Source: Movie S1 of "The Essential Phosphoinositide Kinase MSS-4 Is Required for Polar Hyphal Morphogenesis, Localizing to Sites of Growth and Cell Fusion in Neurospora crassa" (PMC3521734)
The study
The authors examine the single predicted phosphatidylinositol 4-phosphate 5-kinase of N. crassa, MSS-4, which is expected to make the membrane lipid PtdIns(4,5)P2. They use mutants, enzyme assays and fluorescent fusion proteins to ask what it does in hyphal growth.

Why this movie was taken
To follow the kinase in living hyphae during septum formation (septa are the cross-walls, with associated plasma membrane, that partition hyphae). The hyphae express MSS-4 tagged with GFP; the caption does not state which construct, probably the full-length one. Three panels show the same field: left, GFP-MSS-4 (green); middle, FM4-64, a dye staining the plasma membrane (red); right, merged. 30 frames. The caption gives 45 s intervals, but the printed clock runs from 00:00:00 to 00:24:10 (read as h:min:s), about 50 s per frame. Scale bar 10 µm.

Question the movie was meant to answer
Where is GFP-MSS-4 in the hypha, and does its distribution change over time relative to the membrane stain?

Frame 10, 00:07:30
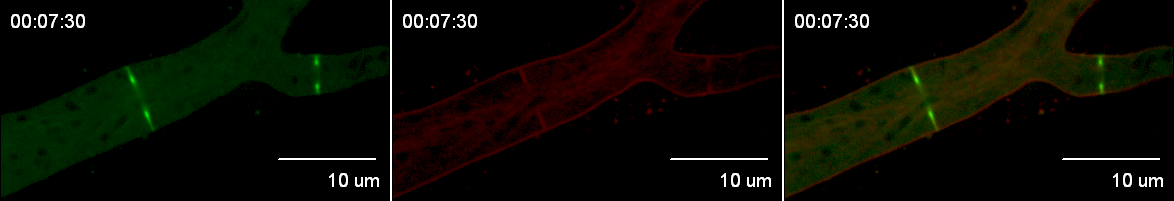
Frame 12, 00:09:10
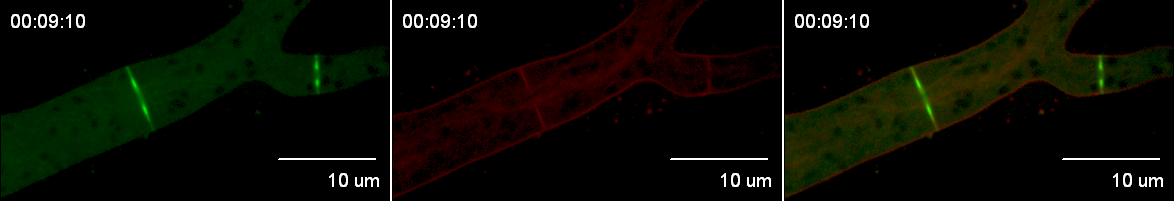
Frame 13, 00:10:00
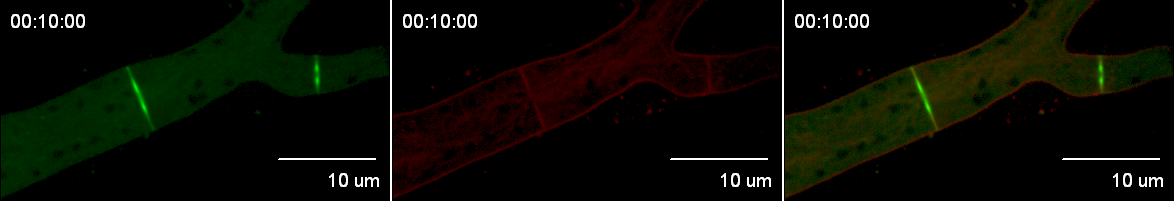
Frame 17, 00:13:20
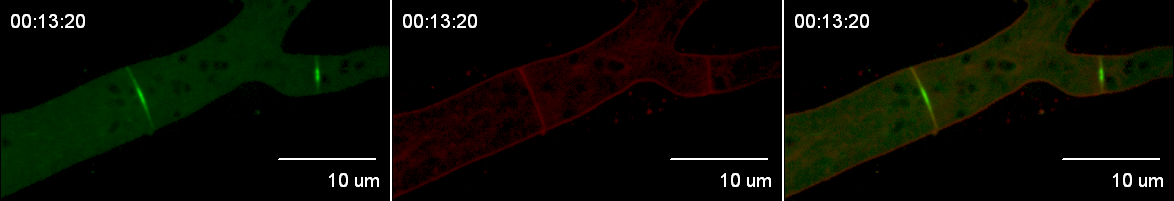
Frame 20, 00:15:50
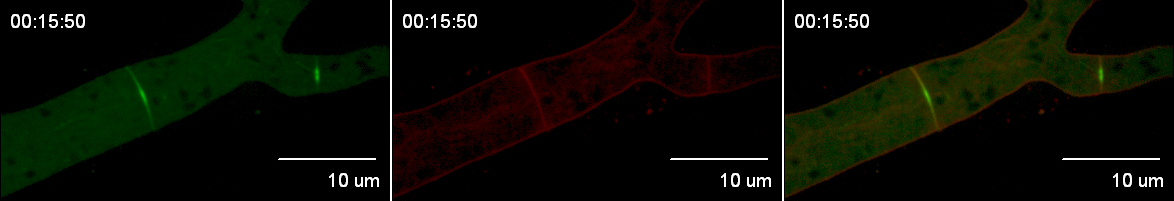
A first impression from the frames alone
Internal membranes change from long axial streaks to a curved whorl just after the septum spans the tube. Seen: until about 00:10:50 the internal FM4-64 staining in this compartment is mostly drawn out along the hyphal axis. At 00:11:40 the pattern starts to curve. At 00:12:30 a clear arch of stained membrane, roughly 5 µm across, wraps a cluster of dark organelle-sized patches. By 00:13:20 to 00:15:00 the texture is mottled, with rounded patches, some with a stained rim. The change follows within one or two frames of the cross-membrane becoming continuous. The notes record only organelles reshuffling. Established: cytoplasm streams along Neurospora hyphae, and septa with narrow pores can create local eddies. Inference: closing the tube down to a pore may stop or divert axial flow, so that cytoplasm recirculates beside the new septum. If so, the internal stain gives a functional readout of closure that the membrane line alone cannot give.

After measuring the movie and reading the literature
Membrane streaks lose alignment beside a new cross-wall
In one fungal tube, lengthwise membrane streaks on one side of a new cross-wall lost their alignment within about two minutes of it spanning the tube; the cause, possibly blocked flow, could not be tested, and a second cross-wall in the same film did not clearly show it.

The tests that would decide the cause cannot be run here: motion at about one second through closure, more hyphae, and a strain that does not septate. The one repeat available, a second septum in the same field, does not confirm the timing. The result is a prompt change at 1 of 2 septa, on one of its two sides, in one hypha.

What is seen is still clear. In Neurospora, cytoplasm moves along a tube, and a septum narrows that tube to a pore. Before closure the dye-stained internal membranes lie as lengthwise streaks, which converge on the narrowing pore in frames 10-13. On the branch side their axial alignment is 0.47±0.06 in frames 1-14 and 0.16±0.08 in frames 16-30. The step falls at frame 16, bootstrap 16-17, and remains after the other side is subtracted. The membrane line loses its last gap by frame 14 and is strong at mid-septum only by frame 16, so the change comes 0-100 s after closure. The loss is largest within about 9 µm. Dimming and noise do not reproduce it.

Several measurements go against a simple reading. The other side declines gradually from before closure. The upper branch also falls, with its best step at frame 18; the near side of the second septum changes at frame 10, before that septum's line appears at frame 12; and the far side is too noisy to use. GFP texture falls only weakly, and alignment partly recovers at the end. The new septum bows by about 0.3 µm, but bow and alignment are unrelated once their trends are removed.

The arch in frame 16 is real, but it is one frame in 30, and the same ring score occurs elsewhere and before closure.

Restricted or diverted flow remains the leading explanation, at about 45%. Flow, pressure and recirculation are untested: nothing can be tracked over 50 s, and the offset between channels shows no opposed streams. Hypha-wide decline, remodelling, or a coincidence with the second septum's closure are live rivals.

The paper uses the movie only for the kinase at the ring and pore; Fig 6E has no membrane dye and Fig 5E shows a different probe. The nearest paper opened times septation with the same dye (PMC4011870), and flow through septal pores is established. What is left as new is a one-sided texture change after one closure. Fast imaging of labelled nuclei through many closures would settle it.

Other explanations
1. Slow or hypha-wide decline (dye uptake, bleaching, light stress, general change in streaming): 25%. For: left side fits a line; upper branch falls; FM4-64 in the ROI drops 36 to 28. Against: sharp branch-side step that survives subtraction of the left side and a noise control.
2. Cytoskeletal or endomembrane remodelling at septation without flow change: 15%. Curved GFP filaments are seen, but their count has no step at closure. Not otherwise testable.
3. Coincidence with another flow change, including closure of the second septum in the side branch, first visible across the middle at frame 12 and 4 frames before the step: 12%. n=1 cannot exclude it.
4. Drift, focus or splice artefact: 3%.
For the arch alone: chance arrangement, or a ring- or horseshoe-shaped compartment as in PMC10124863 (1-3 µm, near tips, so smaller), is favoured since comparable ring scores occur elsewhere.

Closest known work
Nearest opened: PMC4011870 (passages), N. crassa septum development timed from FM4-64 membrane ingrowth. Same: species, dye, septation timing. Differs: the passages read follow the actomyosin ring and do not describe internal membrane texture after closure; it states cytoplasm and organelles flow freely through the pore. Left as new: the prompt one-sided texture change after closure, in one event.
PMC2694278 (passages): streaming up to 60 µm/s and flow through septal pores; no septum-forming time course.
PMC10124863 (passages): ring or horseshoe prevacuolar compartments; rival for the rimmed patches.
PMC5133687 (passages) cites Ramos-Garcia 2009, bulk flow propels nuclei; that paper (PMC2794216) is not in the open collection.
From memory, a lead only: Pieuchot et al. 2015 Dev Cell on streaming subcompartments and eddies beside N. crassa septa. Not found, not read. If recalled correctly, eddies at septa are already known.

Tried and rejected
- Frame-to-frame correlation: near zero at zero shift before and after, peaks scattered or at the search limit; 50 s is too long.
- GFP-to-FM4-64 offset in three bands per side: branch side about +1.3 px before, +1.1 after, scatter 1-2 px, no opposed bands; channel delay unknown.
- Ring template: frame 16 not exceptional.
- Second septum as a repeat: does not confirm; regions small and noisy. I had first called the side branch beyond it unchanged (p=0.71) and used it as a control; its scatter (0.02-0.65) makes that worthless, so it is withdrawn.
- Bow against alignment: not significant after detrending; withdrawn as evidence.
- Dark organelles: branch side 14.3 to 15.5, no clear accumulation; left 18.8 to 12.8, unexplained.
- GFP filament counts: no step.
- Dimming plus noise: does not produce the drop.

